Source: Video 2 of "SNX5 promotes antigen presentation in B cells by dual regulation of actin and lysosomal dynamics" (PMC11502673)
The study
The authors use a mouse IgG+ B-lymphoma cell line, IIA1.6, to ask what SNX5, a protein that binds endocytic membranes, does at the plasma membrane and in the endolysosomal system, in resting cells and after antigen is recognised by the B-cell receptor.

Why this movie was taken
It is the control for a matching movie of cells expressing SNX5-GFP. Here the cell expresses GFP alone (printed label "GFP"), a fluorescent protein not fused to SNX5. One live cell is shown in a single panel, as a single plane by epifluorescence, one image per minute; the printed clock runs from 0 to 19 min. The cell is filmed at steady state for about 10 min, then soluble antigen (an immune complex of anti-mouse IgG antibody fragments with a secondary antibody) is added and filming continues for about 10 min. The display appears to be inverted grey, so darker should mean more GFP signal. Scale bar 10 µm.

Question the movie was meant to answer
Where is GFP alone found in the cell, including at its edge, before and after soluble antigen is added?

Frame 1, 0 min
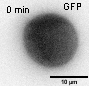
This IIA1.6 B-lymphoma cell carries surface IgG as its antigen receptor. In B cells generally, receptors cross-linked by antigen signal to the actin cortex and are internalised into endosomes, which carry antigen on to processing compartments. SNX5 binds endocytic membranes, so the study asks where it sits at the plasma membrane and on endosomes, and whether receptor engagement moves it. This cell tests the alternative: GFP alone has no membrane-binding domain and, at about 27 kDa, passes nuclear pores; in COS-7 cells free EGFP is equally distributed between nucleoplasm and cytoplasm (PMC2843706). It should therefore report accessible volume, so that thickness or shape changes after antigen are not mistaken for SNX5 recruitment.

The cell is now at rest, before antigen. It is slightly oval, about 14 to 15 µm across, with one broad, low bulge of roughly half a micrometre on the flank where GFP is densest, and no large ruffle. GFP fills its whole profile and fades outward without a distinct rim, as expected of a soluble protein; the surrounding haze is out-of-focus light. GFP is denser in a broad crescent and weaker across a large off-centre region. That weaker region runs out to the cell edge with no denser layer of cytoplasm outside it, which fits thin or organelle-crowded cytoplasm better than a nucleus; the crescent could itself include the nucleus, but nothing marks it. The fine grain is at the noise level, so no endosome-like puncta or vacuoles can be identified.

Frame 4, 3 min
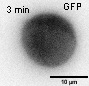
The unstimulated cell keeps remodelling its surface and interior, and soluble GFP follows the available volume. At 1 min the low bulge present at the start sharpens into a shallow shoulder, somewhat over half a micrometre high. By 2 min only a faint haze remains outside that stretch of edge, and by 3 min the sharp shoulder is gone, leaving the broad bulge. A small ruffle or bleb driven by cortical actomyosin would fit this timing, but one image per minute cannot separate the two. GFP in the shoulder is no denser than in the cell body, which suggests that it fills the protrusion without binding its membrane.

The GFP-dense crescent has also turned by about 25-30° around the cell between 0 and 3 min, and the weaker region has moved in the same sense. This fits the cell rolling or its interior turning inside the cortex, although a change in thickness or focus remains possible. Since antigen has not yet been added, these changes set the baseline: edge activity and uneven GFP occur without receptor cross-linking. No rim or puncta appear.

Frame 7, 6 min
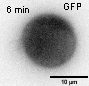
The resting cell keeps working the same flank of its surface, with soluble GFP entering each protrusion only in proportion to its volume. At 3-4 min a paler band lines this flank, probably a broad, thin or out-of-focus fold. By 5 min the band has narrowed and a small, faint bump appears farther along the edge. At 6 min a diffuse fringe reaches roughly 2 µm beyond that point, while the adjacent edge has drawn in slightly and the broad bulge has flattened. Actin-driven ruffling fits such thin, repeated extensions better than a cytoplasm-filled bleb, but without an actin marker this remains a guess.

The dense GFP crescent keeps the position it reached at 3 min, still turned by about 25° from its starting arrangement, with only small wobbles between frames. The earlier turn was therefore not undone, and it did not continue as steady rolling either. GFP still forms no rim or puncta, even where the edge is active.

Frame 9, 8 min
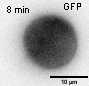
The unstimulated cell withdraws its latest protrusion and returns to a nearly smooth sphere. The fringe seen at 6 min has largely gone by 7 min, and at 8 min only a diffuse haze remains along that flank. A lifetime of a minute or two fits a ruffle whose actin is disassembled and pulled back by the cortex, although a fold moving out of focus would look similar. GFP leaves no dense patch at the site, as expected if it entered with the cytosol and drained back with it, rather than binding the membrane.

Inside, the GFP-dense zone is broad and less divided at 7 min, then by 8 min reaches farther around the flank opposite the ruffle, while the weaker region stays off-centre and still reaches the cell edge. The whole cell moves by 0.3-0.4 µm in each of these minutes, so slight rolling, internal movement or a focus change could all contribute. With antigen still to come, resting GFP shows no rim or resolvable puncta, and edge activity has been intermittent.

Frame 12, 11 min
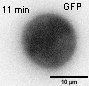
The cell has probably just met soluble antigen, due at about 10 min, although no frame marks its arrival. In B cells generally, cross-linked receptors activate Lyn and Syk within seconds, then raise calcium and loosen and rebuild cortical actin over the next minutes, as receptors begin to internalise. None of these steps is labelled here, and GFP shows no matching recruitment: by 11 min it forms neither a rim nor resolvable puncta.

What does change, abruptly between 9 and 10 min, is the arrangement of the interior. At 9 min GFP-dense material still lies close to the edge on the flank away from the weaker region. At 10-11 min a paler margin about a micrometre wider separates them, while the weaker region on the other side narrows and becomes less distinct, so the dense zone crosses the cell more centrally. Because one side gains what the other loses and the cell's diameter and total signal are essentially unchanged, a shift of the dense body, or of focus or tilt during antigen addition, explains this better than spreading of a new thin fold. The timing coincides with antigen, but so does the handling of the dish, so this cannot be called an antigen response.

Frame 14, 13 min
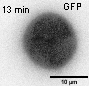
The cell is now probably about three minutes into antigen exposure, and GFP still follows accessible volume rather than collecting on membrane. In B cells generally, engaged receptors would by now be signalling and starting to enter endosomes, but soluble GFP has no way to bind these compartments. Its margin stays paler than the interior around much of the cell, the opposite of a recruited rim.

Inside, the diagonal GFP-dense band of 11 min breaks into broad patches by 12 min, the strongest near one flank. By 13 min that patch has softened and the dense area becomes an irregular, lobed body, with less contrast to the weaker region. Shifting organelles or a turning, grooved nucleus could redistribute GFP this way, as could a focus change. The patches are too broad and diffuse for single endosomes, and two tiny dots near the edge at 13 min are no larger than the grain, which is also coarser in this frame. The cell lengthens slightly, by about 0.3 µm along one axis and narrows by about 0.2 µm across it, a shift no larger than its resting variation in shape. No large new ruffle appears, so a morphological antigen response is still not evident.

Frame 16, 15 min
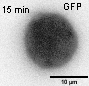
About five minutes into probable antigen exposure, the cell shows only a slight change of shape, and GFP still reports accessible volume. One flank away from the weaker region moves inward by about 0.4 µm and flattens by 15 min, leaving a faint, diffuse shoulder beside it. Most of that movement is a shift of the whole cell, since the opposite edge moves about 0.3 µm the same way, and the cell narrows by only about 0.1 µm. Local cortical contraction with a small fold could account for the flattening, but a similar shoulder appeared before antigen.

Next to the shoulder the paler margin is narrower, as GFP-dense material again lies closer to the edge. That reversal makes the margin noted at 10-11 min less likely to be a lasting, antigen-induced thin fold. The weaker region stands out more at 14 min and softens slightly by 15 min.

In macrophages SNX5 is recruited to macropinosomes, 0.5-5 µm across (PMC2576169), which as fluid-filled vacuoles would exclude cytosolic GFP. No distinct pale void of this kind is resolved here, nor any GFP rim or puncta, although out-of-focus light could hide small vacuoles.

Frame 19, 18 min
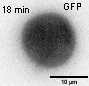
The cell, probably about eight minutes into antigen exposure, rounds up again, and GFP still follows its accessible volume. The flank flattened at 15 min remains flat at 16 min and fills out by 17-18 min, so any cortical contraction there was brief. The whole profile meanwhile moves toward that flank in two equal steps of about 0.2 µm, at 16-17 and 17-18 min, with almost no change in diameter. Both opposite edges shift the same way, the refilling flank by about twice as much as the other, which fits drift or a slight roll with local refilling better than spreading.

The dense body also turns by roughly 30° from 15 to 18 min, in the same sense as at 0-3 min. Because that earlier turn preceded antigen, this one cannot be credited to receptor engagement. The weaker region keeps about the same contrast throughout. A faint fringe develops along the edge at 16-17 min, resembling the resting ruffles but too diffuse to separate from out-of-focus light.

In B cells generally, some engaged receptors would now be in endosomes, yet GFP shows no rim or resolvable puncta. Volume and shape changes alone therefore do not mimic membrane recruitment in this cell.

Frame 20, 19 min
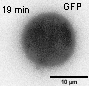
About nine minutes into probable antigen exposure, the cell ends the movie round, about 14 µm wide, and with GFP still spread through its volume. The faint fringe along the edge persists and becomes a slightly clearer shoulder, between half and one micrometre high, while the adjacent edge draws in by a few tenths of a micrometre. A small actin-driven ruffle would fit, but it is no larger than those before antigen, and GFP in it is fainter than in the cell body.

The GFP-dense body splits more clearly into two broad patches, and a paler margin widens by up to a micrometre near the shoulder. Slight rolling, movement of the nucleus or organelles, or a focus change could do this. A tiny dot near that margin is no larger than the grain.

GFP thus forms no rim or resolvable puncta before or after antigen. In this one cell, a comparable SNX5-GFP rim would therefore need SNX5 itself, although nothing here independently confirms receptor engagement.

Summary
This IIA1.6 B cell keeps remodelling its surface and interior while soluble GFP, which lacks a membrane-binding domain, spreads through the space it can enter. At rest (0-9 min) the cell is about 14 µm wide and rounds up slightly as a low bulge flattens. A shoulder sharpens on that bulge at 1 min, and a fringe reaches about 2 µm at 6 min and has largely gone by 7-8 min, as an actin ruffle might. Antigen is due at about 10 min, although no frame marks its arrival. In B cells generally, cross-linked receptors then signal to cortical actin and enter endosomes, but neither step is labelled here. Between 9 and 10 min the GFP-dense body abruptly becomes more central, leaving a paler margin on one side and a narrower weak region on the other; a shift of focus or tilt during antigen addition could do this. One flank flattens at 15-16 min and fills out by 17-18 min, and a shoulder under a micrometre high forms at 18-19 min. The dense body turns by roughly 60-80° in one sense over the movie, beginning before antigen. No sustained, unambiguous antigen response in shape is evident.

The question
GFP alone is diffuse through the cell body, uneven but without a dense rim or resolvable puncta. The resting frames at 0 and 6 min and the frames at 11, 15 and 19 min after probable antigen addition all show this. At the edge GFP fades outward: no sector of the margin is more than about 4% denser than the cytoplasm beneath it, and protrusions are no denser than the cell body. In the matching SNX5-GFP cell, the margin reaches about 24% above the interior in places and ruffles several micrometres long are denser than the body, already before antigen. The movie answers the question clearly for strong rim recruitment in this cell, but only partly overall: epifluorescence blur could hide weak membrane signal, small endosomes or vacuoles, and receptor engagement is not confirmed. With one cell per condition, the difference in ruffle size could be cell-to-cell variation, but the dense SNX5-GFP edge is hard to attribute to GFP or cell volume alone.

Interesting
First, the identity of the two GFP zones is open. Free EGFP is equally distributed between nucleus and cytoplasm in COS-7 cells (PMC2843706), and here the weaker region reaches the cell edge with no denser cytoplasm outside it. It may be organelle-crowded or thin cytoplasm, and the dense lobed body could include a grooved nucleus. The contrast is clear; its identity is uncertain. A live DNA dye with Golgi or ER markers and confocal sections would decide.

Second, the dense body turns mostly at 0-3 and 15-18 min. IIA1.6 B cells reorient their nuclear groove toward immobilised antigen (PMC8863768), so a turning nucleus is conceivable, but the turn starts before antigen and rolling of the whole cell would look the same. Confidence is low; nuclear and surface markers filmed together, with mock addition, would separate them.

Third, resting edge activity recurs along one flank (1-6 min), its site moving along the edge, which could reflect a polarised cortex. My confidence is low to moderate, since focus matters and only one cell is shown. LifeAct with a membrane dye, imaged every few seconds, would separate ruffles from blebs; actin or Arp2/3 inhibitors would test the mechanism.

